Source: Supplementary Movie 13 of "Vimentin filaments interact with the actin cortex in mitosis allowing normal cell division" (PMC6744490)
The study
The authors express full-length vimentin or versions with progressively shorter C-terminal tails in cultured cells, and examine where vimentin lies in interphase and mitosis, its relation to actin, and how cells divide.

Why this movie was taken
It is part of the tail-truncation series. The cells are live SW13/cl.2 human adrenocarcinoma cells, which lack cytoplasmic intermediate filaments of their own. They were transfected to express vimentin(1-459), which lacks the last seven amino acids of the tail. The plasmid makes untagged vimentin and a separate red fluorescent protein (not shown in these frames). Green is GFP-vimentin; the same truncated form is presumably added as a small tracer, as in the paper's other time-lapses, though the legend for this construct does not spell it out. Grey is the transmitted-light (DIC) image. Single panel; time-lapse with images about every 15 min; the printed clock runs from 0 to 2 h. No scale bar in the frames.

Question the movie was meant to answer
How does this truncated vimentin behave as a cell goes through mitosis, and how does the division proceed?

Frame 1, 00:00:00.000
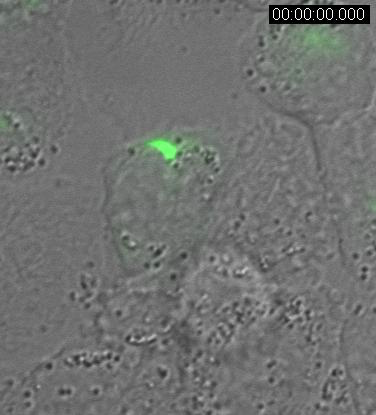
Vimentin assembles its rod domains into flexible filaments, while its short C-terminal tail projects outward and can influence both filament packing and interactions with partners such as actin. In other cells, interphase vimentin usually spreads from around the nucleus along microtubules. At mitosis its fate depends on cell type, from near-complete disassembly to preserved filaments; in SW13/cl.2 cells stably given full-length vimentin, filaments persist and move to the periphery, where they interact with the actin cortex (PMC9235546). These cells have no cytoplasmic intermediate filaments of their own, so any network here must come from vimentin(1-459). The experiment therefore asks whether losing seven tail residues changes where vimentin goes in mitosis, and whether the cell still divides cleanly.

The central cell has gathered most of its GFP-vimentin into one dense crescent just inside one edge. A weaker skirt of signal reaches from it inward and along one side of the cortex; the rest of the cell holds only faint haze, with no continuous cortical layer or extended network. It is probably an accumulation of bundled filaments or an aggregate; this resolution cannot separate the two. The cell's granules lie mainly toward its two ends, leaving a broad smooth middle. Because the cell is still angular and elongated rather than round, that middle is most simply a large nucleus, with the cell in interphase or just entering mitosis; a spindle that excludes organelles is less likely but not ruled out. No furrow is visible, so cytokinesis has not begun.

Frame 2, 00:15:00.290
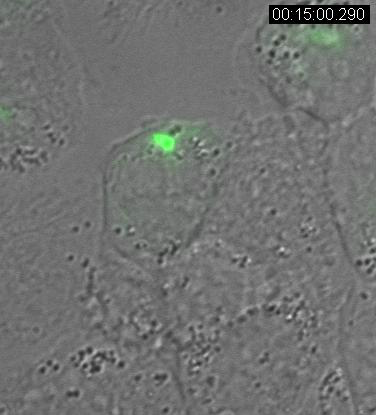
The cell keeps its vimentin(1-459) in one mass and changes that mass's shape rather than dispersing it. Over 15 minutes the crescent has drawn in its tapered end and become a compact, roughly wedge-shaped clump at the same end of the cell, with a strip of cytoplasm now separating it from the membrane. It is therefore deformable and not held flat against the cortex. Either the filaments are bundling more tightly or cytoplasmic forces are pushing and turning the clump; a tilt could also shorten its outline. The surrounding haze shows no clear gain, so there is no sign of large-scale disassembly into soluble vimentin.

The granules have shuffled but still sit at the two ends, leaving the smooth middle clear. The cell's border is sharper, especially against its neighbour, which may reflect mitotic rounding, though a small focus change could do the same. No chromosomes can be resolved and no furrow has formed, so the mitotic stage remains uncertain.

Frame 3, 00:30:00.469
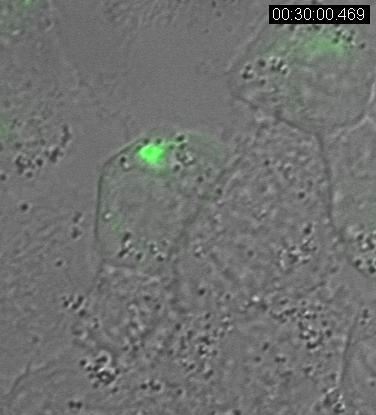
The cell still holds its vimentin(1-459) as a single mass at the same end, but the mass is not a sealed lump. It has become blunter, and the weaker signal that already lay beside it now shows as a thin strand running along the cortex among the granules, while a softer fringe still faces the clear middle. Filaments may be being drawn out of the mass, or an existing bundle may have come into focus. Granules now crowd its outer side, probably because cytoplasmic flow or motor transport packs both into the space outside the organelle-free centre. The mass also lies a little nearer one flank of its own cell. Drift of the field does not account for that, but motor transport and a change in cell shape cannot be told apart from one step.

The cell is still angular and about as long as before, so it has not yet visibly rounded. The granules at the opposite end now lie slightly nearer the mass, but the border behind them is too faint to show that the end itself has drawn in. The faint vimentin patches near the sides do not form a cortical layer. With no chromosomes resolved, the cell could still be pre-mitotic or early in mitosis; cleavage has not begun.

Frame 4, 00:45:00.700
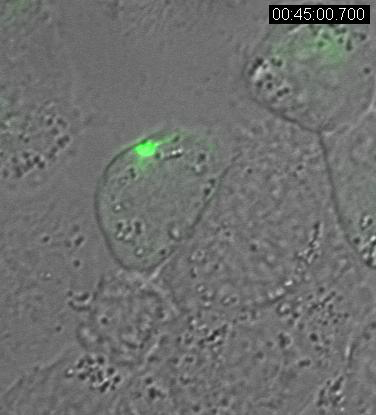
The cell is probably rounding up as cortical tension rises: its angular corners have smoothed into a continuous curve, and the end away from the vimentin is now a rounded cap. In other cells, actomyosin stiffening and loosened adhesion drive this step on entry to mitosis. Neighbouring cells also look crisper, so a focus change explains some of the sharper border but not the lost corners.

Vimentin(1-459) remains in one mass, which now abuts the cortex where granules lay between them before. It has kept its inward fringe, and the strand along the cortex persists and looks thicker, favouring a real bundle over a passing focus effect. Contact at one spot could mean binding to cortical actin, or simply that the mass has been pushed outward; vimentin has not spread around the cortex.

Granules have spread from the ends along the flanks, still ringing a clear centre, as expected around a spindle or a nucleus. No chromosomes or furrow are visible.

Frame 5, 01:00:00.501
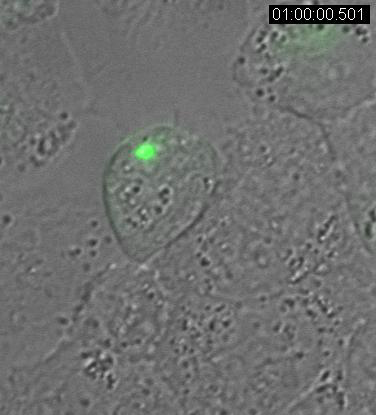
The cell keeps its vimentin(1-459) in one mass but no longer holds it against the cortex. The mass is now a compact oval set back from the membrane, with only a faint patch where the cortical strand ran and little of the inward fringe. The contact at 45 minutes was therefore not a stable anchor in this view. The strand may have been reeled in or detached, or may now lie out of focus; the haze shows no clear gain that would indicate large-scale disassembly.

Granules have left the end away from the vimentin and cluster in what had been a smooth, granule-free middle. If that middle was a nucleus, its envelope may have broken down and opened the space to them, as happens on entry to mitosis; but neighbouring cells' granules also look different, so the focal plane may simply pass above or below it.

The cell continues to contract toward a rounder shape, its outline about a tenth smaller and slightly less elongated than 15 minutes ago. The end away from the vimentin is pointed where it meets its neighbours, so rounding is uneven: cell junctions there probably still hold against cortical tension. No chromosomes or furrow are visible.

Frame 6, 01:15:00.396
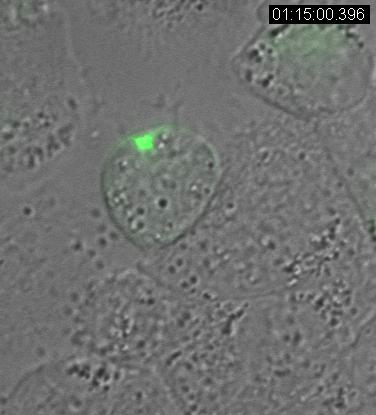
The cell has pulled in most of the pointed end that its neighbours seemed to hold and is now closer to round, with a smooth, curved border that still tapers slightly at that end. This supports mitotic rounding, probably through rising cortical tension and loosened adhesions, with the point having been a late attachment.

Vimentin(1-459) is still one mass, but it is back against the cortex. Its outer face is flattened along the membrane, its corners are drawn out, and a strand again runs along the cortex beside it. The strand's return makes permanent detachment unlikely: the contact either re-formed or had been out of focus. Vimentin still forms no continuous cortical layer. The cytoplasmic haze looks slightly stronger, but so does a neighbour's, and a rounding cell is thicker, so this is weak evidence for disassembly.

Granules have left their central cluster and scattered, many toward the flanks. No chromosomes or furrow are visible.

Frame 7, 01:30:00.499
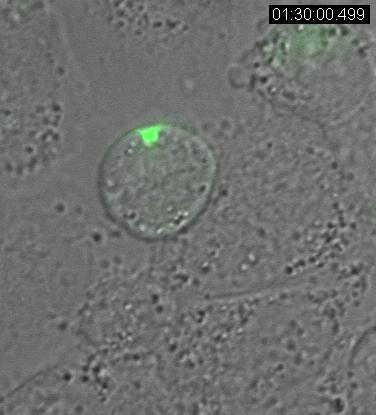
The cell has now finished rounding: the remaining taper at the end away from the vimentin is gone and the outline is almost a circle, its long axis only about a tenth longer than its short one. This is the strongest evidence yet for mitosis; in other cells a contractile actomyosin cortex and raised hydrostatic pressure drive this shape (PMC4148660). Granules have left the middle and lie at the periphery, mostly at the end opposite the vimentin, as expected if a spindle now fills the centre and excludes organelles. A faint line, about a third of the cell's diameter, runs from near the centre toward one flank; it could be part of a chromosome plate, but it is too short and weak to call metaphase.

Vimentin(1-459) remains pressed against the cortex, its broad base following the membrane's curve and its narrow end pointing inward. It has kept contact across the last two images while the border changed shape, which would suit attachment to cortical actin, but spindle crowding could equally wedge it there. It still neither spreads into a cortical layer nor visibly dissolves, and no furrow has formed.

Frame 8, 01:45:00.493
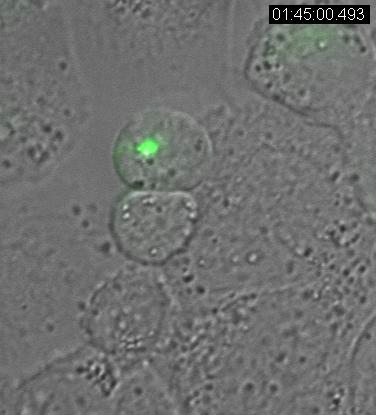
The cell has divided: within 15 minutes it lengthened by about a third along the axis through its vimentin-bearing end and constricted across the middle, leaving two rounded daughters pressed together at a flattened boundary. Anaphase and furrowing fell between frames, but an actomyosin ring is the likely cause. The cut lies within about 20 degrees of the faint line seen earlier, which is compatible with that line being part of a metaphase plate but does not establish it. Cleavage looks complete in this plane, though a thin midbody bridge could remain unseen.

Vimentin(1-459) stayed as one mass and went to one daughter, perhaps because it lay near one spindle pole, away from the cleavage plane; the other has only a faint haze. The intact mass evidently did not block furrowing. It now lies inside its daughter, with weak signal along one flank, so its contact with the cortex did not hold in this view. Release as the cortex relaxed is possible, but the daughters differ in focus, so it could still touch cortex above or below. The vimentin-bearing daughter looks about a fifth larger in outline, which focus could exaggerate.

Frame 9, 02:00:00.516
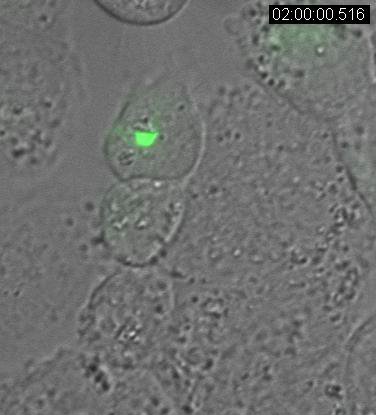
The daughters have started to leave the mitotic shape. The vimentin-bearing one has stretched into a teardrop, its far end thinning into a pale, poorly defined margin away from its sister. The other has lost its crisp circular outline and fills out against the shared boundary. Both changes suit the relaxing cortical tension and renewed adhesion that follow cytokinesis in other cells. No furrow regression is visible, so the division holds so far, although a midbody still cannot be resolved.

Vimentin(1-459) remains one mass well inside its daughter, which supports real separation from the side cortex. It has changed from a blunt clump to a wedge with a straight face and drawn-out corners, as if filaments were pulled or pressed against something, perhaps organelles or a re-forming nucleus. Weak signal trails from those corners toward one flank and the spreading end, perhaps loose filaments, but it does not amount to an extended network; the sister has only faint haze. In this cell, the truncated vimentin neither formed a cortical layer nor visibly dispersed, and was inherited very unequally, yet cleavage went ahead.

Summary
Vimentin filaments form a deformable network whose fate at mitosis depends on cell type, while actomyosin rounds the cell and then cleaves it. This SW13/cl.2 cell has no other cytoplasmic intermediate filaments, yet it gathers most of its labelled vimentin(1-459) into one mass near one end, already present at 0:00 with a weaker skirt beside it. At first the cell was angular and elongated around a smooth middle, probably its nucleus. From 0:15 to 1:00 the mass compacted and changed shape, and its contact with the cortex came and went in this focal plane. The cell contracted from 0:45, unevenly, with a pointed end at 1:00, then became nearly circular by 1:30, probably through rising cortical tension. By then the mass was broadly pressed against the cortex, and granules lay mainly at the periphery, as expected around a spindle. Between 1:30 and 1:45 the cell elongated and cleaved. The mass passed intact to one daughter and now lay away from the cortex. By 2:00 the daughters were losing their round shape, with the division still holding and no extended vimentin network regrown.

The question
The movie answers partly. In this cell, vimentin(1-459) stays as one mass through mitosis, touches the cortex only locally (clearest at 1:15 and 1:30), and forms no continuous cortical layer or obvious soluble pool. The cell still divides into two daughters, and the furrow has not regressed by 2:00 (1:45 and 2:00). The mass goes to one daughter.

The study's other movies put this in context. In two movies of cells with full-length vimentin, the label spreads through the rounded cell and both daughters receive some. Another cell with this same truncation carries diffuse, partly peripheral label and divides with label in both daughters. So a persistent mass is not an obligatory result of losing seven residues; the amount expressed, or a mass formed before mitosis, may matter. Few cells are shown, so frequencies cannot be judged.

Anaphase and furrowing fell between frames, and neither chromosomes nor a midbody could be clearly resolved, so accurate segregation and final abscission remain unproven.

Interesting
One daughter inherits nearly all the visible vimentin (1:45, 2:00); the sister's haze is at most about a fifth of the displayed signal, and less in truth because the mass saturates the image. The sisters could therefore differ in mechanics, or in damaged protein if the mass is aggresome-like. In other cells aggresomes stay with one spindle pole and pass to one daughter without preventing cytokinesis (PMC1750924). The inequality is clear; its consequences are a guess. Following sister pairs with stains for filaments, ubiquitin and centrosomes would test this.

The mass takes different shapes in different settings: a compact oval when set back from the cortex (1:00), broad-based with drawn-out corners against it (1:30), and straight-faced inside the daughter (2:00). It may be a deformable filament bundle under tension rather than a rigid aggregate. I am moderately confident that it deforms, although tilt contributes. Photobleaching, electron microscopy and acute actin or microtubule disruption would help.

The division axis ran roughly through the mass. Vimentin could bias spindle orientation, a spindle pole could position the mass, or it could be chance; confidence is low from one cell. Imaging many cells in 3D with labelled tubulin and chromosomes would separate these.

